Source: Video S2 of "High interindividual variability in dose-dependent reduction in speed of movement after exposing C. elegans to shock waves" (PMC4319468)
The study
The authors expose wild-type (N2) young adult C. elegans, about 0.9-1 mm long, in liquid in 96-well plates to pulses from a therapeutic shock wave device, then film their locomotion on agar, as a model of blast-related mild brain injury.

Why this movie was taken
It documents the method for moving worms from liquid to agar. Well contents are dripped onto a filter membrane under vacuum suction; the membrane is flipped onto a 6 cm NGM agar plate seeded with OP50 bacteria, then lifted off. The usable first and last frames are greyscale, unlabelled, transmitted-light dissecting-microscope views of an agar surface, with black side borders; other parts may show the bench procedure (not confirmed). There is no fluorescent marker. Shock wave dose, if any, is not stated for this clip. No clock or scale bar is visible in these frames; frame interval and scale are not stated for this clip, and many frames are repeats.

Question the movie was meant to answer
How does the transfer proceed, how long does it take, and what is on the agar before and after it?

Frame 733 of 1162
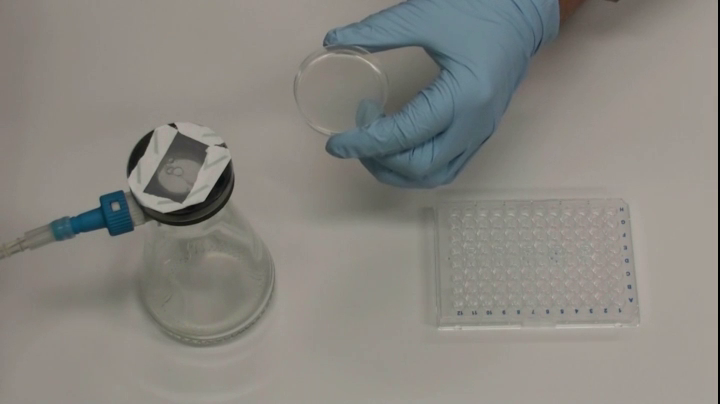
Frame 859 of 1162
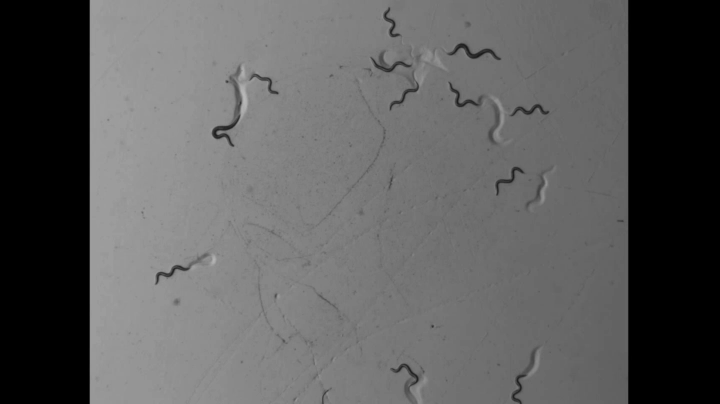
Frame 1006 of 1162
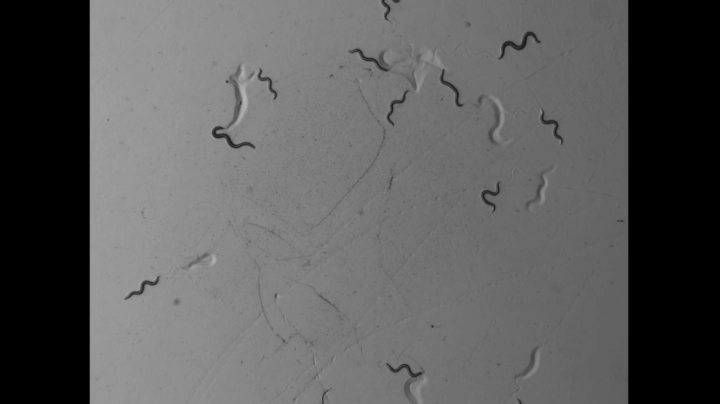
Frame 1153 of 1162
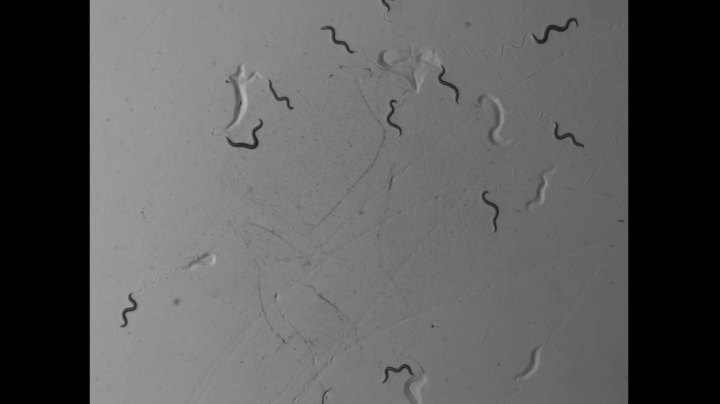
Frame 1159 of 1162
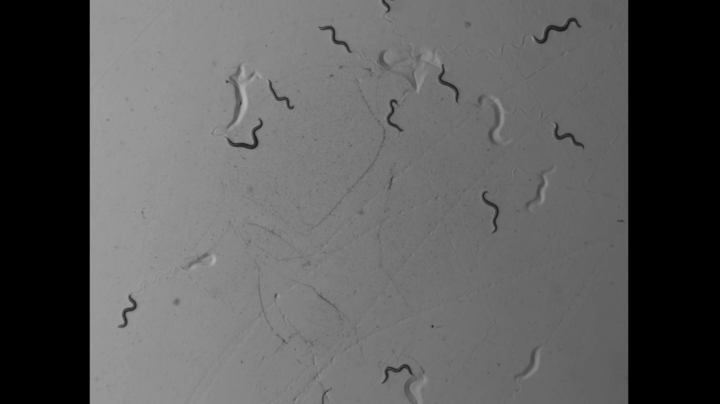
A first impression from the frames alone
Pale marks may be casts of body posture before crawling began. Seen: several pale marks are about one worm long but wider than a body. The curved one bends once and the lower right one is gently curved, without the several alternating bends of the crawling animals beside them. The longest mark has a worm at each end. As the hooked worm slides out (about frames 1059-1159), it leaves a pale, outlined trace matching its hook, and a crescent-like mark becomes clearer beside the branched deposit as a worm leaves it. So the surface can record body shape. Inference: the marks may preserve the posture, and perhaps the side-to-side struggling, of worms held in film before they crawled. That would be a readable record of the swim-to-crawl change, which was not filmed. The sinuous mark at the right is an exception and could come from a worm already making crawling waves.

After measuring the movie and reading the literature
Wet-transfer marks only loosely match worm shape
Broad, lasting marks near worms set down on agar match a still worm's shape only loosely in the few cases that can be checked, and nothing in the films shows that they record how each worm moved before it crawled.

The decisive test cannot be run: none of the films shows a mark being made, so no vacated mark in the main movie can be matched to its maker's posture. My one numerical test of a vacated mark, in Video 5, did not rise above blank agar.

What is seen: worms moved by flipping a filter membrane onto agar are accompanied by broad, shaded marks. In 7 of 7 regions the marks stay unchanged through the clip (correlations 0.97-0.99, drift at most 0.05 px). Slender marks span 11-13.5 px, against 3.6-4.4 px for thresholded worms. Three of four traced marks are longer than any measured worm in the clip, and the curved mark bends twice, in opposite directions.

Two supporting observations weaken. The hook trace is narrow and lies behind a worm sliding forward, like neighbouring tracks. Such trails repeat earlier body shape and follow a shallow channel pressed by surface tension. The crescent is uncovered, not formed, as a worm moves off.

Still worms in the other movies allow a limited comparison. Of seven nearly straight ones zoomed, three have a full-length mark, two a partial or wedge-shaped one, and two no clear mark. Both bent ones zoomed have their hollow filled by relief: an L-shaped worm in Video 6 and a C-shaped one in Video 4. A curled worm in Video 5 lies in a straight-sided diamond. These cases were picked by eye. They show a loose link between body and mark, not a faithful cast, and do not need movement during filming. Earlier movement is not excluded, and Video 4 worms do move within wide marks.

What is inferred: liquid or disturbed lawn between membrane, worm and agar leaves a smoothed footprint. The Methods fit this, but liquid, impression and moved bacteria were not separated. Relief sign does not help: only one of four thin traces is clearly opposite to the marks, two match them, and one is mixed. Three empty streaks in Video 5 also show that some marks have no worm.

The paper's text, Figures 1 and 5 and Table S1 do not discuss the marks; Figures 2-4 were unopened. The nearest paper describes the surface-tension channel. All that is left as new is a modest description of broad transfer marks. The proposed record of the swim-to-crawl change is not supported.

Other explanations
1. Faithful casts of pre-crawl posture: about 15%. For: 3 of 7 still straight worms have elongated matching marks; the curled Video 5 worm leaves an inner band that looks like its first posture. Against: 2 of 2 still bent worms have filled hollows; 3 of 4 traced marks exceed a worm's length; the numerical test of the Video 5 band failed (relief SD 2.99-3.10 within body outlines up to frame 141; blank median 2.32, 99th percentile 3.71).
2. Smearing by worms moving in a film: about 15%. For: Video 4 worms move within long wide marks, and some wavy exit traces are wide; 3 of 4 main marks are longer than a worm. Against as the only cause: marks at worms still throughout the clip. Earlier movement cannot be excluded.
3. Pre-existing scratches, ordinary tracks, or impressions from membrane folds without worms: about 4%. For: three empty streaks in Video 5. Against: most wide marks have a worm in them or a thin track leading out. Explains the hook trace, as a track.
4. Compression or focus artefact: about 1%. Fixed relief in four movies argues against it.

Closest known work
Nearest: PMC2430527 (passages opened): surface tension of a thin water layer presses a worm to agar, forming a shallow channel it follows. Same: wet agar takes the shape of a worm's path; accounts for the thin tracks and hook trace. Different: no wide marks after membrane transfer. Left as new: only the description that membrane-transferred worms can be accompanied by broad marks that fill the hollow of a bent body (2 of 2 zoomed).
PMC3391229 (passages opened): body postures are segments of the trail of a worm crawling without slip, so a trail matching an earlier body shape is expected. Its trails come from superimposed frames, not surface marks.
PMC4814519 (passages opened): same laboratory and transfer; no marks in passages returned.
PMC12565115 (passages opened): later shock-wave work with rapid transfer; no marks in passages returned.
PMC9637769 (passages opened): gait change between viscosities; no surface record.
Searches for imprints or traces found nothing nearer.

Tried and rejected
Hook trace against body outline: could not discriminate. Video 5 band against past postures: within the blank-agar null. Relief sign, marks against tracks: 1 of 4 thin traces opposite, 2 of 4 same, 1 mixed, so dropped as evidence; the a check value for the Video 6 mark was a bad measurement, and its realignment in a check was poor (55% of rows). Crescent forming with time: rejected. Contrast slope 0.89-0.95 in marks against 0.96 in blank agar: slight loss, drying or lighting not separable. Not run and not possible from these files: posture at deposition, mark height, and a blinded worm-by-worm comparison with the maker's posture.

